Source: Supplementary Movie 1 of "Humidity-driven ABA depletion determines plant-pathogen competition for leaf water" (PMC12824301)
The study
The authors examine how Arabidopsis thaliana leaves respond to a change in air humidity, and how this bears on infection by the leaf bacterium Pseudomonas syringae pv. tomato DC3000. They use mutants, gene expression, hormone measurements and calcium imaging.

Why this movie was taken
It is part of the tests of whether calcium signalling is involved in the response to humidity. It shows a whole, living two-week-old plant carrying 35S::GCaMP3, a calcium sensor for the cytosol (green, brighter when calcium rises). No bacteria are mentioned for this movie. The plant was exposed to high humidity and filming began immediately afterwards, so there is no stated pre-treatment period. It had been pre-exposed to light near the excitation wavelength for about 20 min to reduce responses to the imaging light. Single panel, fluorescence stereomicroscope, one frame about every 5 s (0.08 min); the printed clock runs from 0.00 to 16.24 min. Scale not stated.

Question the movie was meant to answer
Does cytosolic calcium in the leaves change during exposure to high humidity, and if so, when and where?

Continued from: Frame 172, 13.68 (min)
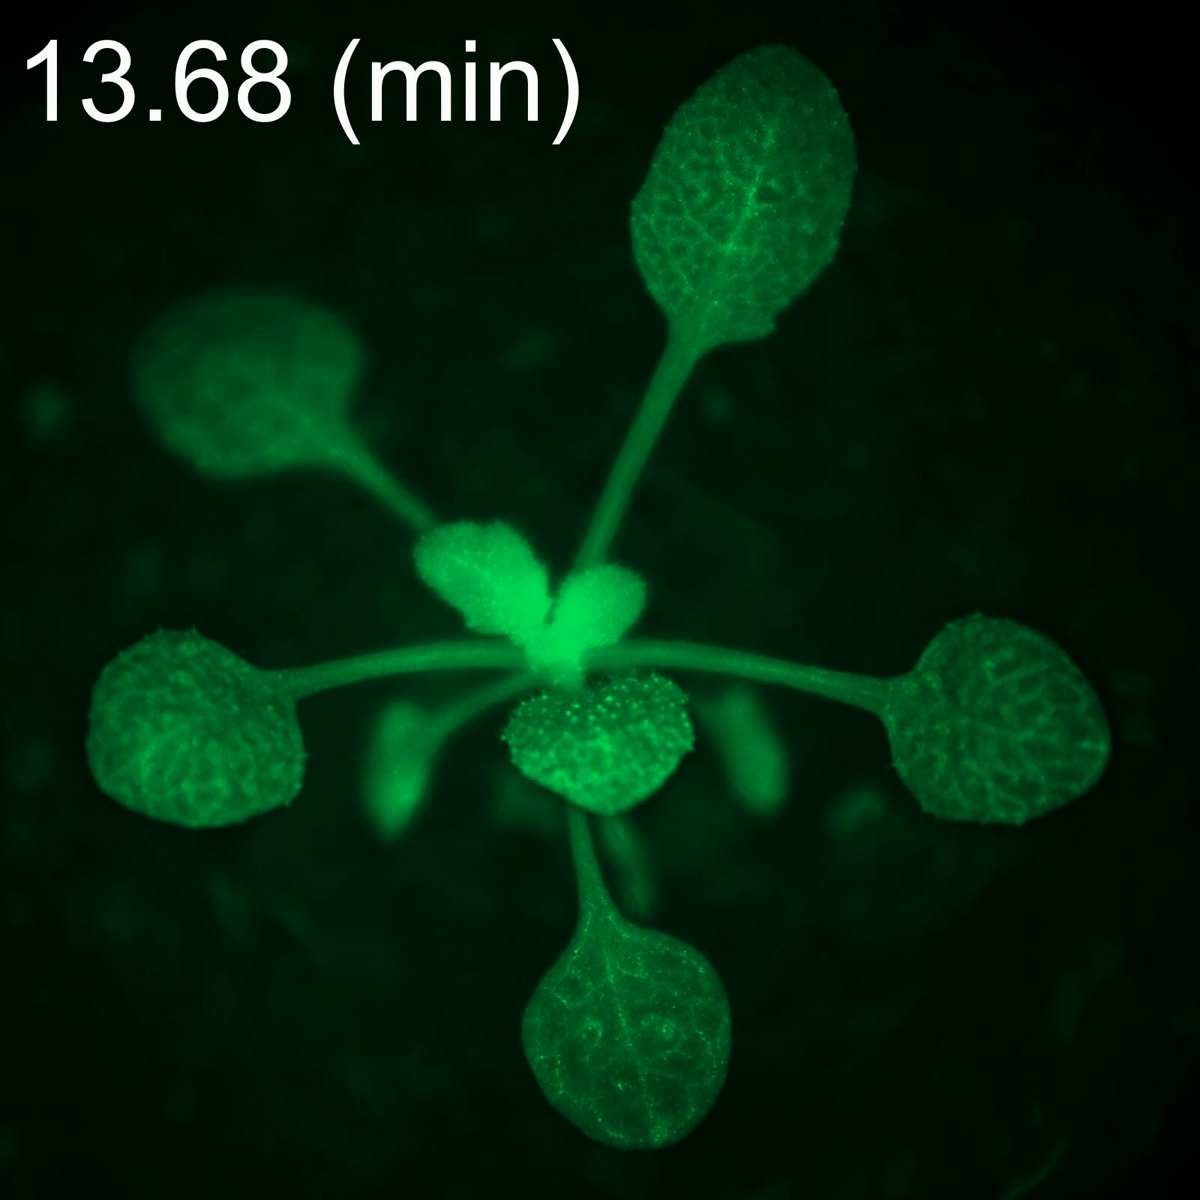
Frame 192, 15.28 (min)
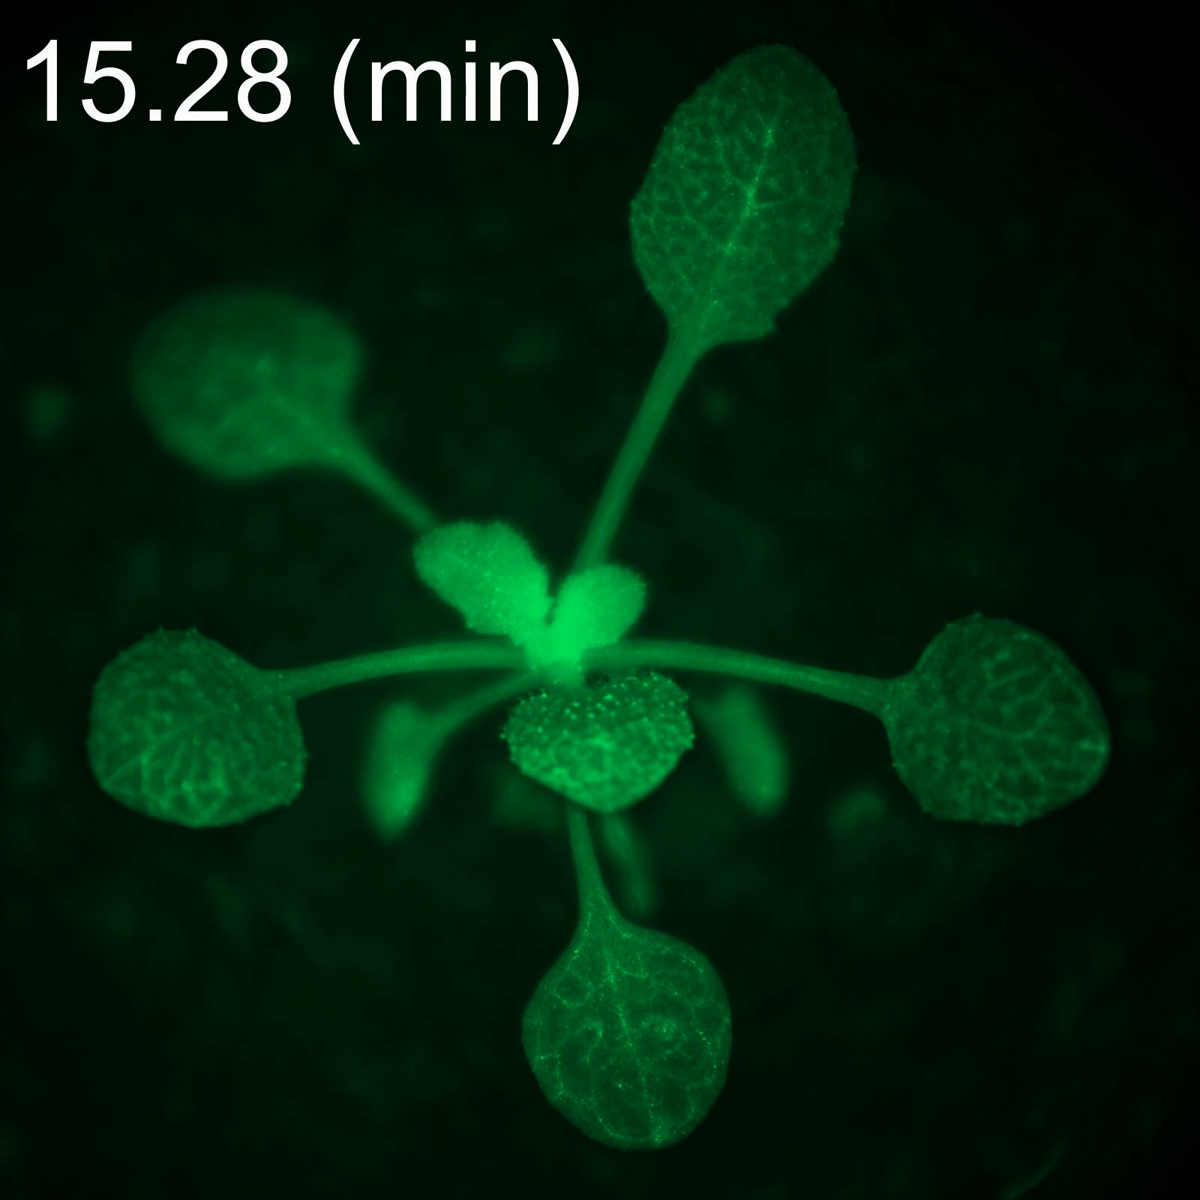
Calcium continues to settle across the mature true leaves, leaving cells in or beside the veins as the clearest remaining source of GCaMP3 signal. The round blade that had kept a soft mottle joins the others: its decline, under way since about 12 minutes, now uncovers branching lines, clearest in its outer half. The elongate leaf continues the same way, with a sharp midrib against a darker blade, and the opposite round blade darkens around its network. Clearance by pumps is probably outpacing entry. The veins also lose signal, only less than the tissue between them, so this is unequal loss rather than a new vein signal, and denser cytoplasm along veins could also keep them brighter at rest.

On this falling background, small spots light and fade again in both round blades from about 13.9 minutes, each lasting up to about a minute. Local channel opening therefore resumes while the leaf-wide response is still subsiding, much as similar flares preceded it.

The out-of-focus blade shows faint veins too, but a slight tilt could contribute. In the trichome-studded leaf, patches soften while the points stay bright, and the larger apical leaf dims. The petioles still carry no pulse. Sensor fading may add to the general decline.

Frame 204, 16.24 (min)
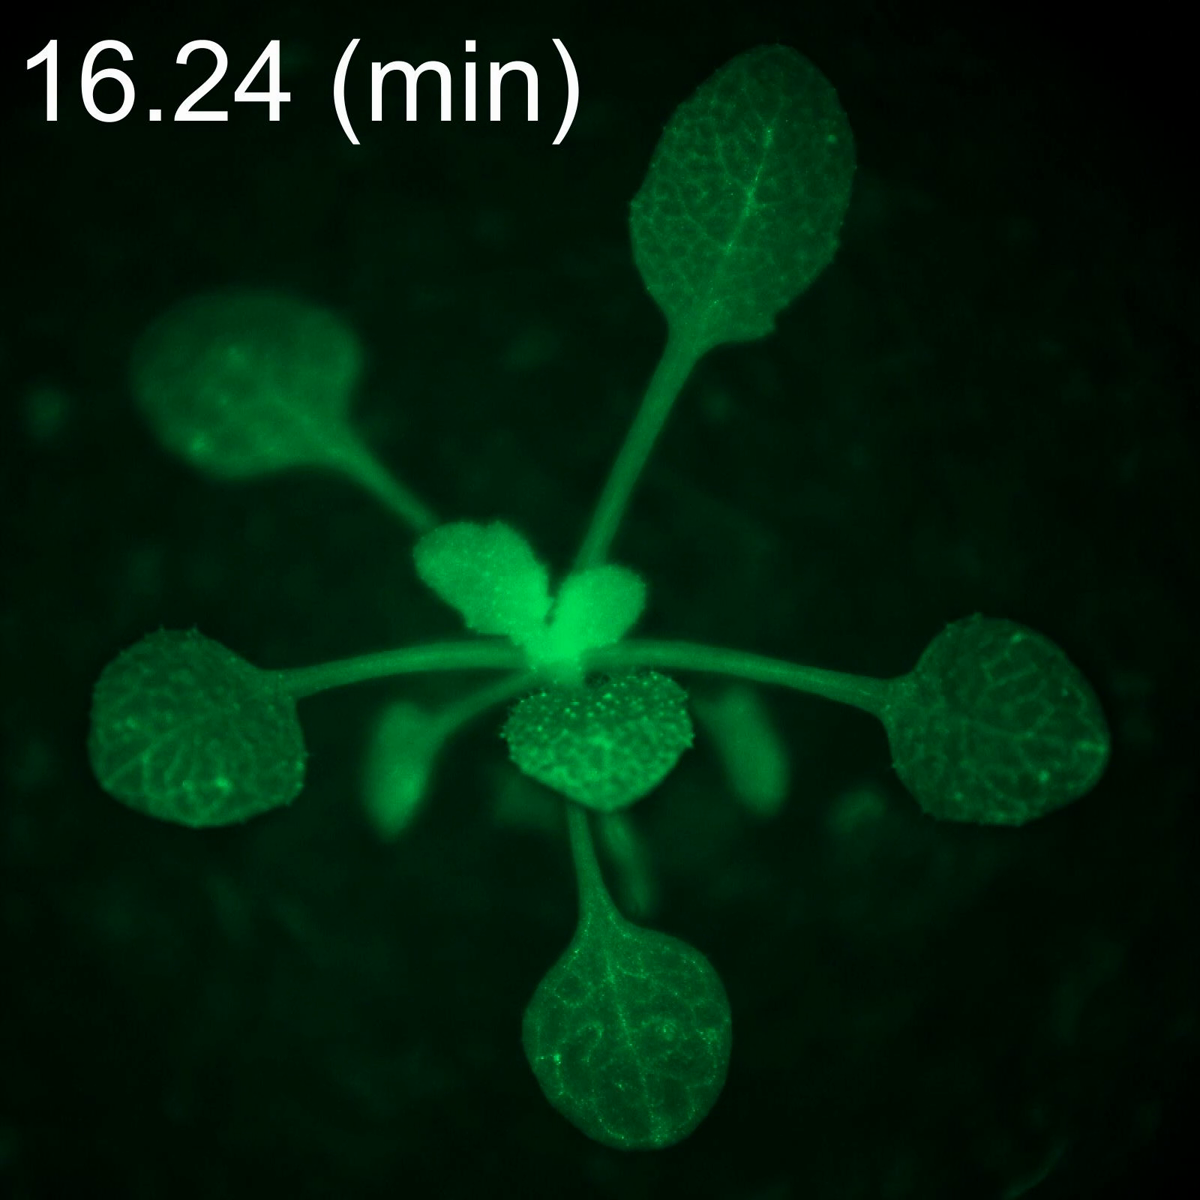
Small groups of cells keep opening calcium channels in scattered bursts while the leaf-wide response goes on subsiding. From about 15.7 minutes, GCaMP3 spots appear or strengthen in both round blades, near the margin of the older blade and, by 16.2 minutes, in the out-of-focus blade. That blade's outline stays fixed, so tilt is unlikely to explain its spots. They continue the flares that resumed in the round blades at about 13.9 minutes and are only somewhat more numerous now in one of them, so their near-coincidence across leaves is weak evidence for a shared trigger; the petioles carry no visible pulse.

The elongate leaf gains only a few isolated points and keeps its midrib signal, and the apical and trichome-studded leaves hardly change. The narrow out-of-focus leaves beneath the rosette, which had stayed high, now begin to dim. The mature true leaves have lost most of their gain, but roughly a quarter to two fifths of it remains, so calcium has not fully returned to its early low when filming stops. Without a dry-air control, this movie alone cannot assign that activity to humidity.

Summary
Leaf cells keep cytosolic calcium low with pumps, so opening channels produces rises that GCaMP3 reports as brightening. In this plant the signal first fell by roughly a quarter in the expanded blades within 15 seconds, without any lamp change, then built over minutes, leaf by leaf. Local flares came first: in the older blade, probably a cotyledon, a patch brightening by 0.24 min became an expanding ring. The young leaves gave a first pulse, peaking at about 2.2 min in the trichome-studded leaf and near 3.3 min in the larger apical leaf, then a larger second rise from about 3.7 min that reached a plateau by 6 to 8 min. The three mature true leaves rose mainly after 6 min, from their margins toward their midribs, and peaked at about 10.8 to 11.6 min at slightly more than twice their early low. An early branching network gave way to an even mottle as tissue between the veins caught up. All three then declined, with local spots returning from about 13.9 min. No pulse was seen in the petioles, so local triggering seems likelier than long-distance signalling. Rising leaf water status and turgor may be the trigger, but that is a guess.

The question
GCaMP3 signal does change in the leaves during exposure: first in young leaves (frames at 2.24, 4.32 and 5.84 min), then in mature true leaves (7.44, 8.72 and 10.08 min), with peak and decline by 12.16 min and partial return by 16.24 min. The probable cotyledon, like an out-of-focus blade beyond the apex, gains little overall. Steady fluorescent specks around the plant rule out lamp drift, and opposite changes within one leaf, rings and reversible patches make true calcium changes likely, despite leaf movement and possible sensor fading. The movie answers when and where clearly at leaf scale, but only partly overall: it has no pre-exposure baseline or dry-air control, so it cannot show that humidity caused the changes; the imaging light or handling could contribute.

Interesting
First, mature true leaves fill from the margin toward the midrib over two to three minutes. The order is clear in both round blades and weaker in the elongate leaf; its cause is unknown. Edges may gain water status or reach a threshold first, or calcium may spread from cell to cell. Humidifying one part of a blade, or blocking plasmodesmata, could separate these.

Second, two sites, one in the older blade and one beside the elongate leaf's midrib, send out slowly expanding rings that leave a dimmer centre. They resemble the concentric waves that spread from touched trichomes in other work (PMC8904797), but the older blade has no visible trichomes. The expansion is well supported; the trigger could be humidity, touch or a small injury. Untouched leaves, deliberate light touch and dead-cell staining would help separate these.

Third, small scattered flares occur early, before the leaf-wide rise in mature leaves, and again after its peak. They could be independent of the main response or mark cells near threshold; confidence is low. Longer recordings with logged humidity, repeated humidity steps and a dry-air control could test this.

